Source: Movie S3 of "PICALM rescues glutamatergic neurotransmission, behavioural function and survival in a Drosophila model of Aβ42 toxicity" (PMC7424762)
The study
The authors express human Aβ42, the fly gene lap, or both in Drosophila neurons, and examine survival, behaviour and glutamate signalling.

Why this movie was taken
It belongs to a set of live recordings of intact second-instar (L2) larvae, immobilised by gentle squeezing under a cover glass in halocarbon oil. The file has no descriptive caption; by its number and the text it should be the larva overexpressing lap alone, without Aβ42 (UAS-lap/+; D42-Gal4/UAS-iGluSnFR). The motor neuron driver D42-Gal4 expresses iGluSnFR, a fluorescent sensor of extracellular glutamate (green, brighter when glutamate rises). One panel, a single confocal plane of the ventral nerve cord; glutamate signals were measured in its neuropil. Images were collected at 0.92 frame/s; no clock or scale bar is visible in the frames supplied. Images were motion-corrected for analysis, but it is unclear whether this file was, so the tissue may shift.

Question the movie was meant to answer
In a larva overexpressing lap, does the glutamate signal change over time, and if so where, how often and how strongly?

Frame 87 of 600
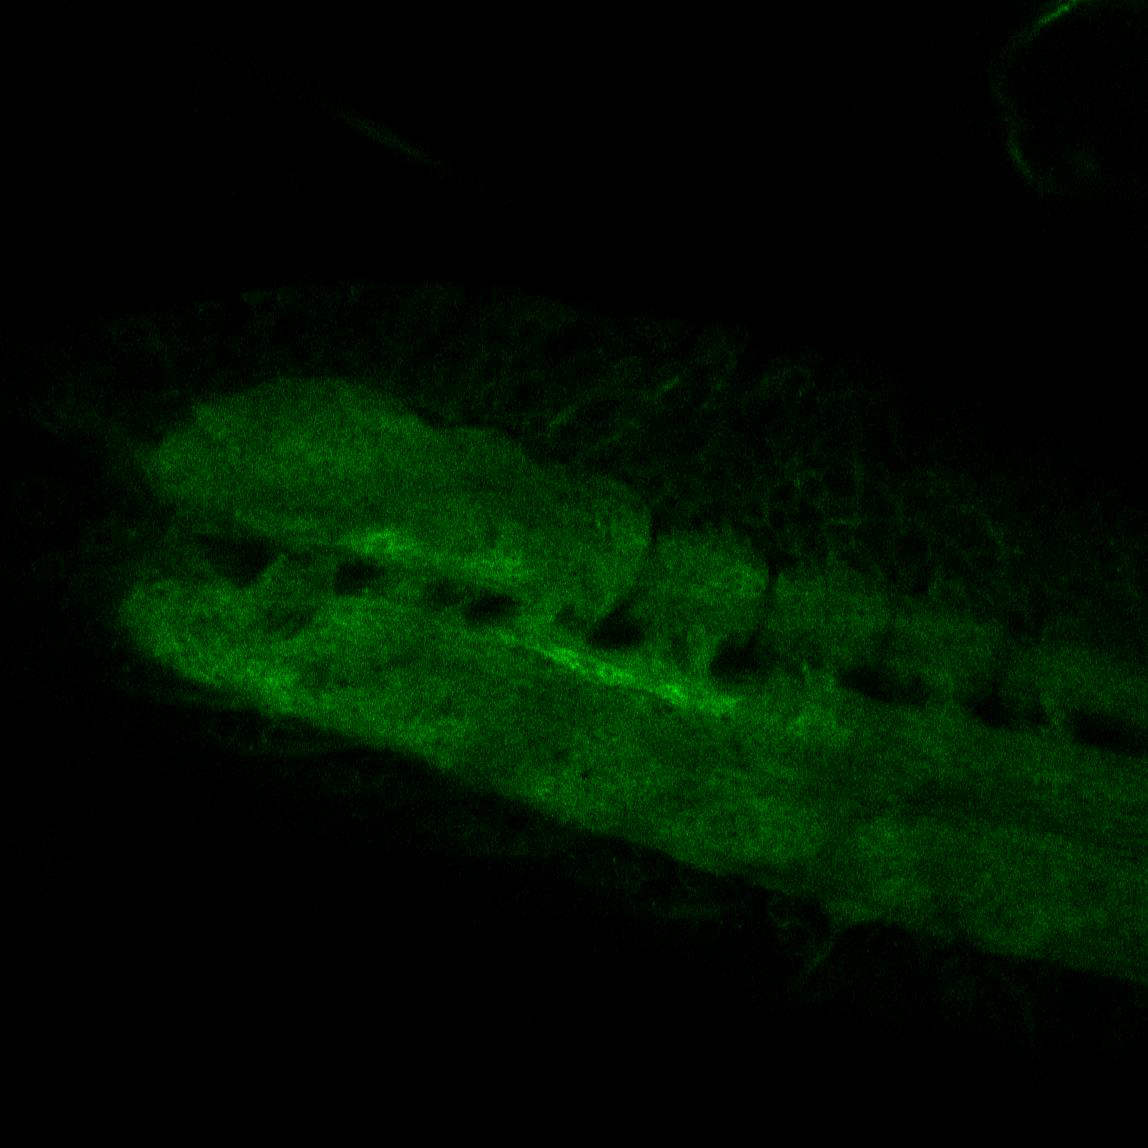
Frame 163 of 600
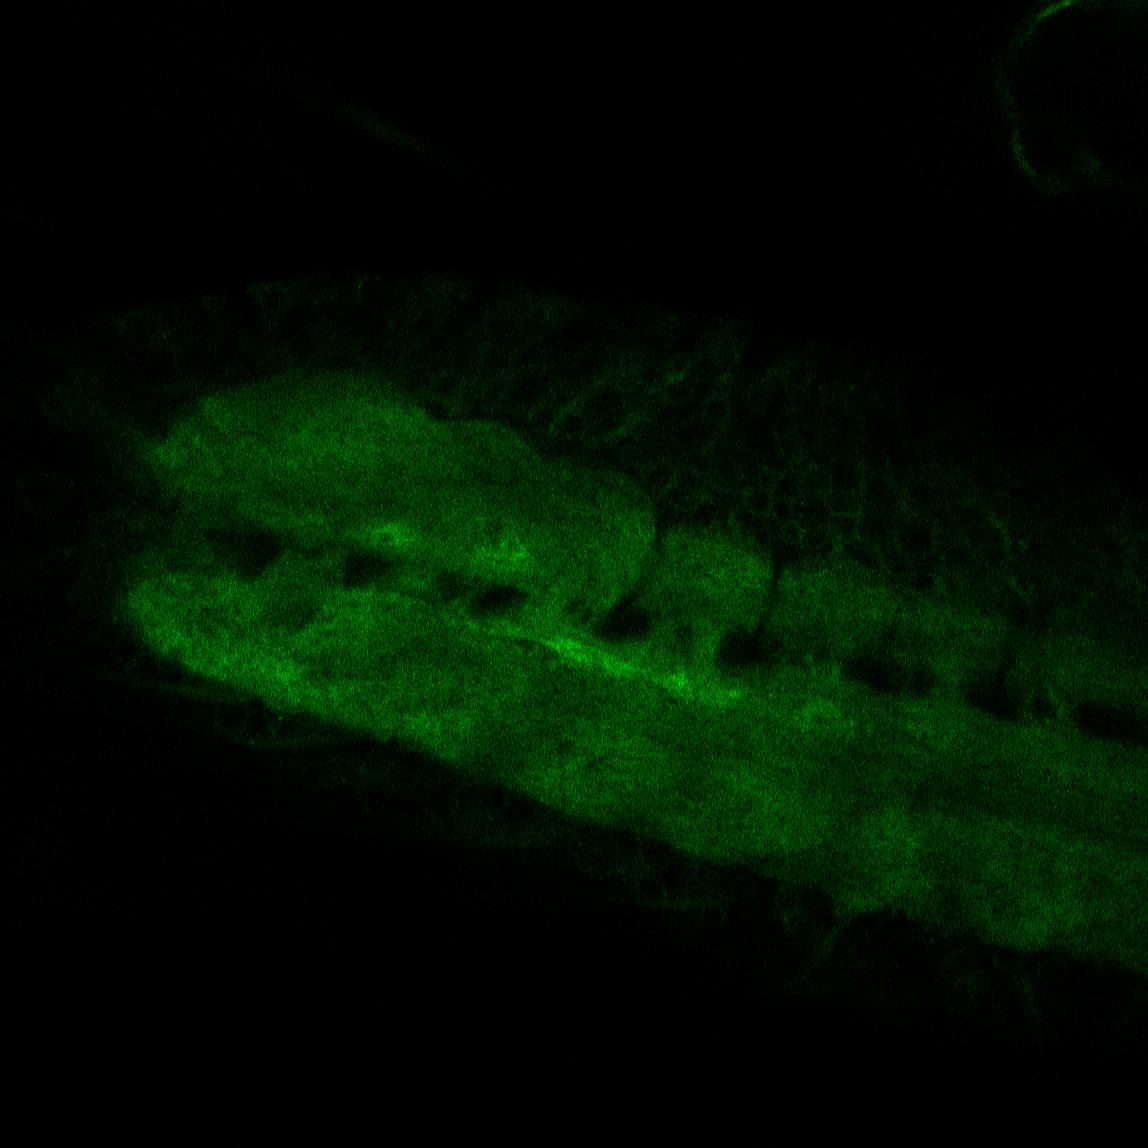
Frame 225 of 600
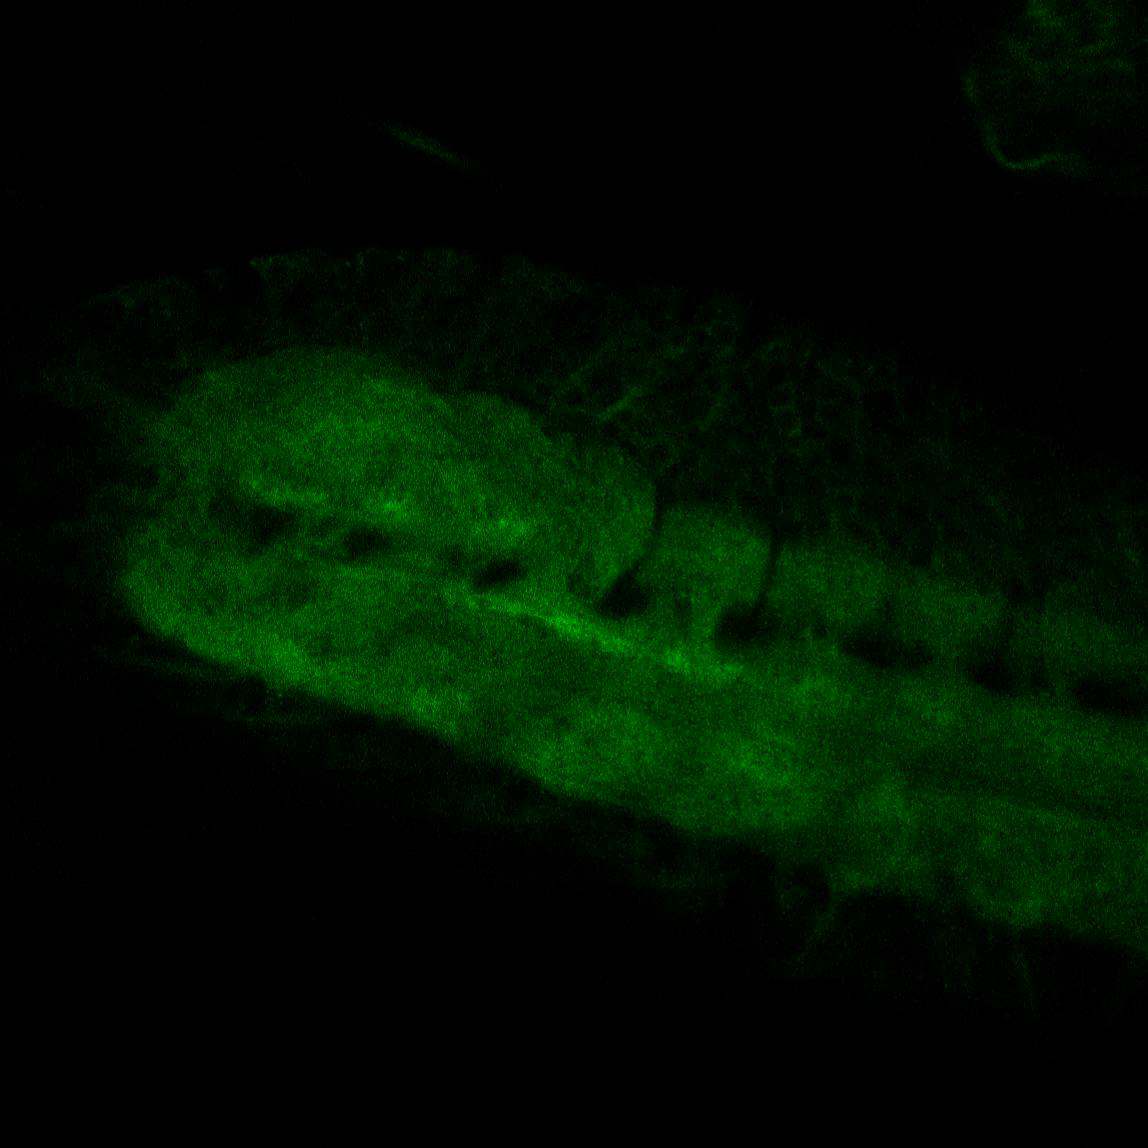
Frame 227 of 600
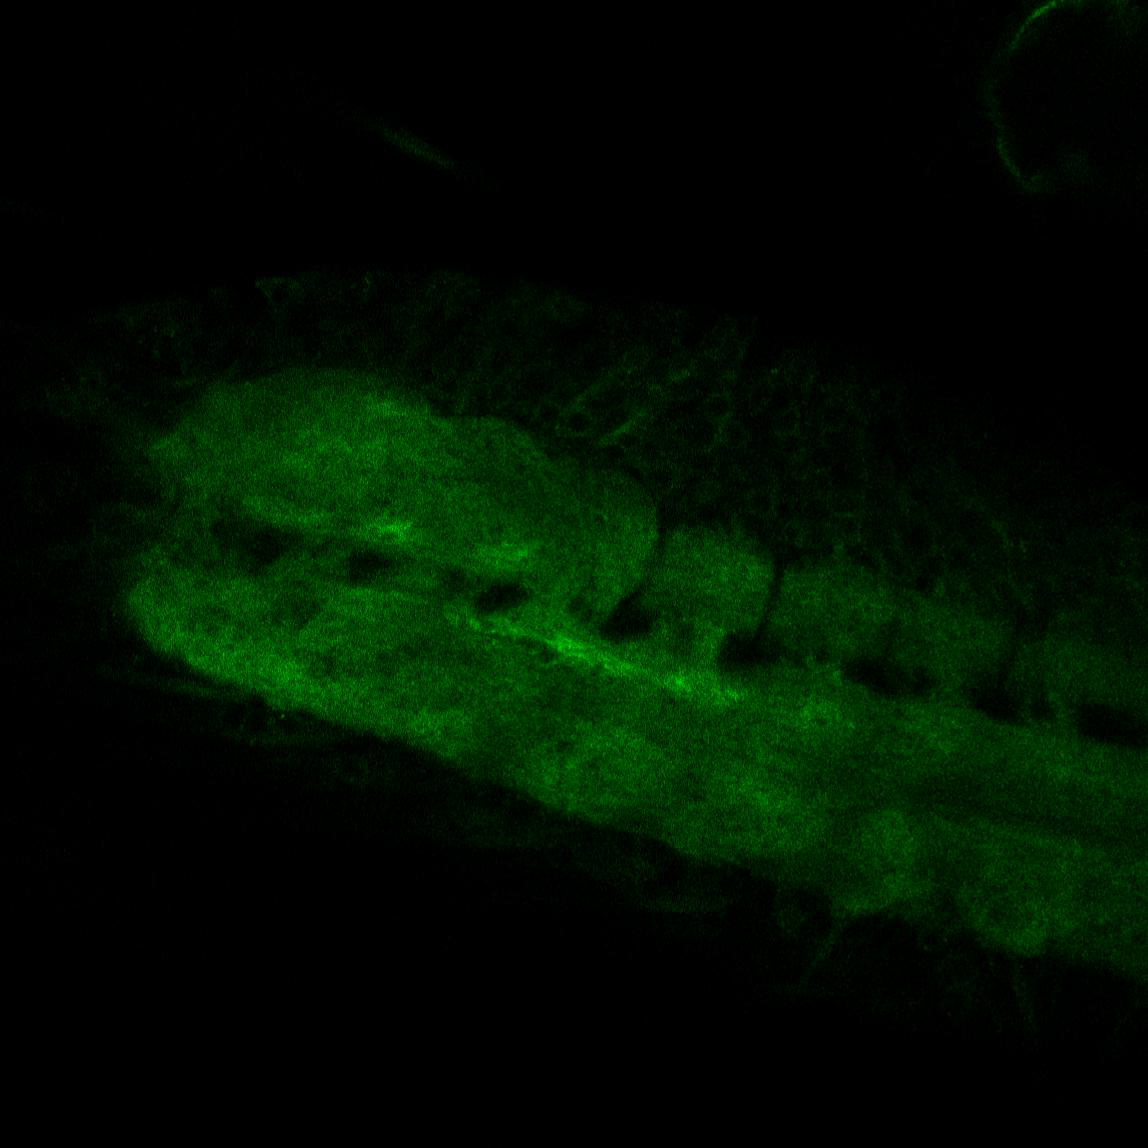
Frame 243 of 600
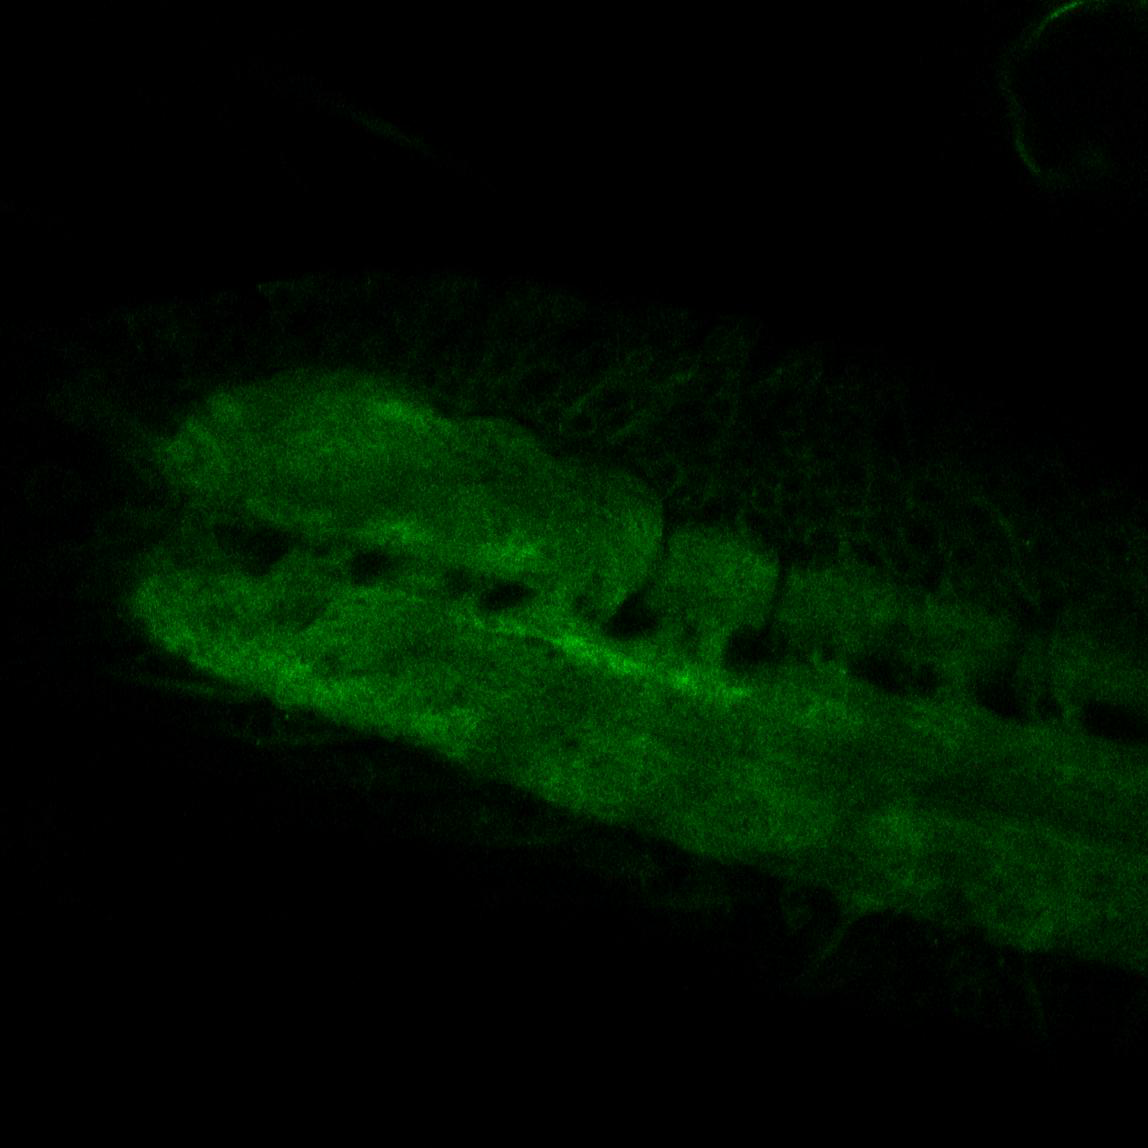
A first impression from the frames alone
Intervals between forward waves lengthen step by step before the waves cease. Wave starts measured in the notes, about 55, 110, 192 and 305 s, give intervals of roughly 55, 82 and 113 s. The fourth wave also fades sooner along the cord. A gradual slowdown before loss suggests declining wave-generator excitability or growing inhibition, rather than a sudden loss caused only by the plane shift. Posterior bouts speed up over the same recording, so the two patterns change in opposite directions. Three intervals from one larva could still be chance.

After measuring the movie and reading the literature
Four growing wave gaps fit chance propagation failure
In one squeezed fly larva, four tail-to-head waves of glutamate signal came at growing gaps (about 55, 82 and 114 s) while most bursts at the tail end did not spread forward; the ordering could be chance and the cause is untested.

The cause of the growing gaps could not be tested, and a check of my own first explanation partly failed. I had argued that the posterior rhythm runs on unchanged while ever more bursts fail to spread. That holds for the first two gaps. In the third, one burst is strong and two are weak; under stricter thresholds local bursts number 1, 3, 1 or 1, 2, 1. The tail end was itself quieter there.

The timing is nevertheless correct. Four of 4 tail-to-head waves are plain, starting near frames 51, 102, 177 and 282, with gaps of about 55, 82 and 114 s. A template scan finds no overlooked wave before the plane shift.

Declining excitability is not supported. Mid-cord amplitude is 0.42, 0.41, 0.43 and 0.53, and speed does not fall. The last wave fades further forward, but wave 3 was the strongest there, and the fade coincides with the onset of a lasting tissue shift.

Most posterior bursts stay local. Mid-cord responses are 0.22-0.39 for the four waves and at most 0.11 for 23 other bursts. Up to 285, 4 of 11 bursts become forward waves; later, 0 of 17. This drop holds over seven thresholds (p=0.007-0.023), but the split was chosen afterwards and matches the plane shift. Added full-size waves score above 0.75 in only 69% of later placements, so weak waves could be missed. Two weak tailward events and one truncated forward event show that the strip still responds. The reported posterior speed-up is temporary.

The rising order itself is weak evidence. Placing the middle waves at random among the bursts gives rising gaps in 4 of 28 choices, or 6 of 36 with a small precursor.

None of 3 other movies repeats a steady lengthening followed by loss. Movie 2 is irregular and recovers, though its gaps lean upward (p=0.06, including one wave counted twice). Movie 1 has growing gaps between four posterior events, with one complete wave. Movie 4 moves too much. Nothing can be said about lap.

The source paper does not report wave spacing; its trace for this genotype shows bursts about 28 s apart, near the early rhythm here. The nearest opened work already names posterior bursts that do not become waves in isolated cords (PMC9018013). What remains is one intact-larva glutamate example of variable propagation, with an ordering that chance can give.

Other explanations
1. Declining wave-generator excitability (first reader). For: ordered gaps, weak tip bursts at 244 and 270, no later full wave. Against: 4 of 4 waves keep amplitude and speed, the last being strongest mid-cord; 17 posterior bursts follow. About 0.1.
2. Real decline in propagation, including growing inhibition, a programme switch or rundown of a squeezed larva. For: 4/11 to 0/17; two tailward events after 360; rundown is mentioned for isolated cords. Against: split made afterwards and confounded by the plane shift; inhibition was not measured. About 0.25.
3. Plane shift hides later waves. For: it begins with wave 4's fade; anterior structure correlation falls to 0.70 by frame 590. Against as sole cause: the gaps grew before it; events near 362, 439 and 537 are visible in the same strip. Adding full-size template waves to later frames gave scores above 0.6 in 94% and above 0.75 in only 69%; at half size 49% and 18%, and this does not model loss of plane. So weak waves could be missed. About 0.1 as the main cause of cessation, more as a contributor.
4. Missed waves inside the gaps: not found.
5. Effect of lap: cannot be tested with one larva per genotype.

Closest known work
Nearest: PMC9018013 (opened, passages). Isolated larval cords make forward waves, backward waves and 'posterior bursts', earlier called 'aborted waves', that are not followed by forward waves; rundown is mentioned. Same: local posterior bursts mixed with waves. Differs: calcium, isolated cord. Left as new: only one intact-larva glutamate example with three rising gaps, not shown to exceed chance.
PMC4637366 (opened, passages): fictive forward waves 0.9 +/- 0.9 per min with brain present. Same: slow, variable waves. Differs: isolated third-instar CNS.
PMC11965661 (opened, passages): more events fail to propagate in L1 than L3 cords. Same: failed propagation. Differs: stages, isolated CNS.
PMC7424762: source paper, opened in passages.

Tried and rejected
Withdrawn from my first draft: that the tail end did not slow down and that failed bursts alone explain all three gaps; the threshold scan went against it for the third gap. Repeated frames: no near-zero frame differences. Frame 8 event as the end of an earlier wave: no mid-cord front in frames 1-7. Missed waves: template scans. Loss of amplitude or speed: absent. Upper-hemicord plateaus with abrupt edges (245-260, 316-358) set aside as likely focus, registration or baseline effects. Searches; the paper cited by the authors for iGluSnFR waves was not found. Not possible here: more larvae per genotype, a stable plane, perturbation of inhibition.

